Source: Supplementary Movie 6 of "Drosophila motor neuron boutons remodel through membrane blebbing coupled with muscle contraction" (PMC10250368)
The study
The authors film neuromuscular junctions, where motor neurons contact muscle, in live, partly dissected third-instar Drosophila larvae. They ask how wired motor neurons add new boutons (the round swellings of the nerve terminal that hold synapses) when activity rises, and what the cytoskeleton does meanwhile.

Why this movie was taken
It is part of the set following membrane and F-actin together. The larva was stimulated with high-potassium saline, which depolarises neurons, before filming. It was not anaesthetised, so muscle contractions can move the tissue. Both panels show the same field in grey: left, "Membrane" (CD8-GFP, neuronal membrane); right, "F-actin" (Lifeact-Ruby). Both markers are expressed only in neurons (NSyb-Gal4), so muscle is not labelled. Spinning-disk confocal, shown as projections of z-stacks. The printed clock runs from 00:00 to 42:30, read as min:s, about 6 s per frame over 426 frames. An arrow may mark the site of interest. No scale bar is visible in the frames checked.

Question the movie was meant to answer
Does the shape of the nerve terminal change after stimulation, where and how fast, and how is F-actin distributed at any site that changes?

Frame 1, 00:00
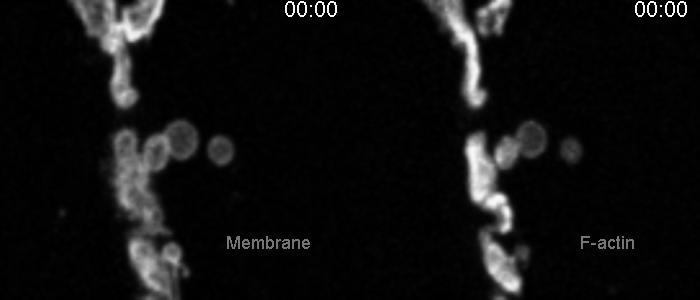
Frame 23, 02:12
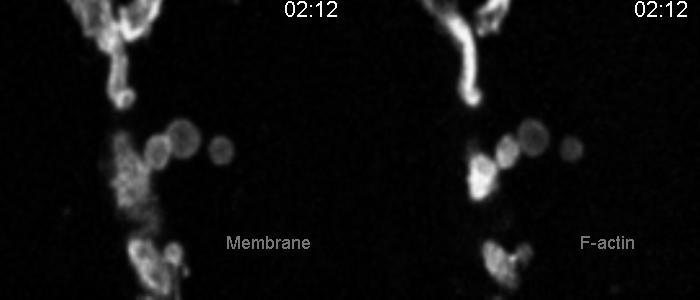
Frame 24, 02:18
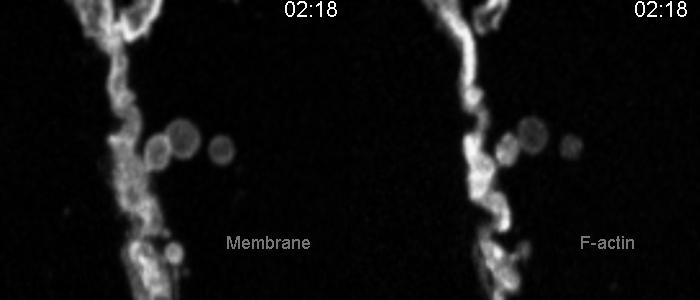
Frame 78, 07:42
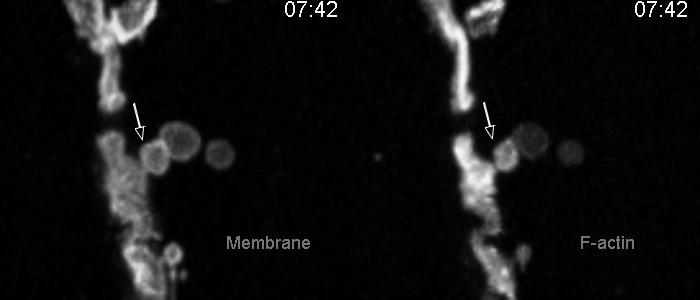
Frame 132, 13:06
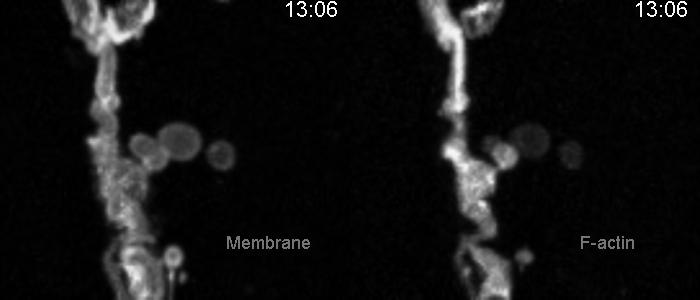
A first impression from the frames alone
The largest bouton goes through a slow swell-and-shrink cycle, with the neighbour's bud forming during its swelling phase. At 00:00 this bouton is taller than wide. By eye on the close-ups its side-to-side width grows by about a quarter by about 12:06, when it is wider than tall. It is rounder by 18:30-19:24, then narrows from about 28:12 to near its starting width by 42:30. The notes treat the early widening as slight and the late shrinkage as separate; together they look like one cycle lasting tens of minutes. Swelling begins before or alongside the neighbour's bud. That would fit a pressure or volume rise shared by several boutons, with the bud as the place where the cortex yielded. In known bleb cycles, expansion is followed by slower retraction, but usually over seconds to a few minutes, so this would be unusually slow. Overlap with the neighbour hides one edge early on, and depth or tilt could change the outline.

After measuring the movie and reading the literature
A large nerve bouton slowly widens, then shrinks
In one stimulated fly nerve ending, one round swelling widened in outline by about a quarter over eight minutes, starting several minutes before its neighbour sprouted a bud, and then narrowed over half an hour to smaller than it began.

After high-potassium stimulation, the authors filmed a short string of round boutons beside a nerve terminal, and their figure follows a bud on the innermost one. The first reader noticed that the next, largest bouton also changes size. I could not measure volume, had no same-length unstimulated control and could not test pressure, so only the outline is established, in one bouton of one larva.

The outline change is real. I traced the outer edge in 425 of 426 frames, leaving out the sector hidden by the neighbour. Width rises from 36.7 to 46.6 pixels, then falls in two steps to 34.1; height goes from 40.3 to 39.1 to 38.7; area from 1159 to 1426 to 1030 square pixels. Noise is about half a pixel. The F-actin channel follows the same course, and edge threshold or hidden sector does not remove it. Focus did shift, but sharp refocus steps change width by under one pixel.

Widening begins near 2 minutes and is largely complete by 8.4; the bud first shows at 7-8 minutes. So the bud did not start the widening. Whether they share a cause is untested, and the evidence leans against a string-wide swell-and-shrink: only one of two measurable boutons goes through it. The outermost widens by 2-3 pixels in the same window but ends 8% larger in area than it began.

"Swelling" is also unproven. Early on, the bouton widens along one axis while its height dips, as a tilted or squeezed bouton would. The late phase is better evidence of shrinkage, because both diameters fall on a free outline, but a rigid oblong body turning cannot be excluded.

F-actin in this bouton falls by about 40% to 18 minutes, then nearly doubles before the frame 228 disturbance, while the bright arbor stays level; a further step coincides with that disturbance. The main late shrinkage follows. Against a simple actin account, the first narrowing comes at the lowest F-actin, and the outermost bouton refills too without comparable shrinkage.

The paper already links F-actin build-up to smaller boutons and shows round boutons shrinking over 30-60 minutes. Supplementary Fig. 6a shows the new bud's edge declining late in this movie. Fig. 2b contains our bouton, wide and later round, unremarked. What remains new is the earlier widening and its timing. Searches of open papers found no match.

Of five other movies, two had a bouton I could fit and neither shows the cycle, in shorter recordings. I rate this a modest, single-case addition; the original z-stacks would settle it.

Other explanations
Rotation or tilt at constant volume (about 25%): for, height falls as width rises, both outer boutons widen together, and tissue drifts by tens of px. Against, width and height are both smallest at the end; a rigid oblong body could still do this. Not excluded without z-stacks.
Squeezing or stretching along the bouton string at constant volume (about 15%): for, widening is along the string and is greatest while the bouton overlaps its neighbour; the first narrowing accompanies loss of overlap. Against, both diameters fall later, on a free outline.
Focus or z-range artefact (about 5%): the imaged z-range moved, as arbor segments vanish and return, but sharp refocus steps changed width by less than 1 px.
Neighbour overlap: adds up to about 5 px error with the widest exclusion at frames 75-104; it does not explain the late shrinkage.
Bud pushing the bouton: unlikely; widening began about 5 min earlier and the bud is on the far side of the neighbour.
Osmotic recovery after high-K+ wash-out or failing tissue: causes of a real volume change, untested. The stimulation saline was osmolarity-adjusted, and high K+ is reported to harm muscle viability.

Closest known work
Nearest: PMC10250368 (source, opened): blebbing framework and slow bouton shrinkage with F-actin accumulation. Left as new: the preceding widening of an already formed bouton, its order before the neighbour's bud, and the two-step decline, in one bouton.
PMC6709223 (opened by keyword only): two pathways of activity-driven bouton growth; no keyword hit on bouton swelling or shrinkage. PMC8631638 (opened by keyword only): high K+ changes structure and harms muscle viability; no swelling hit.
Search openings only, not opened: PMC4632591 (blebs retract as a re-formed cortex pulls membrane back; other cells, model), PMC13326708 (bouton enlargement after LTP in rat, fixed, 2 h), PMC2724735 (immature fly boutons are shed and degenerate).

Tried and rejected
A first RANSAC fit returned no output and was replaced by least squares. Very wide sector exclusion (80-240 degrees) was judged unreliable while the neighbour overlaps. The automatic bud-patch count was unreliable before frame 70 because axon pixels entered it, so bud onset was read by eye. Movie 2's fit lost frames (200 of 293) and its positions are scattered; only the direction of growth is used, as a positive case. Correlation between boutons is not treated as coupling. The first draft rated shared pressure and the novel case higher; both were lowered because the outermost bouton's area does not follow the cycle.

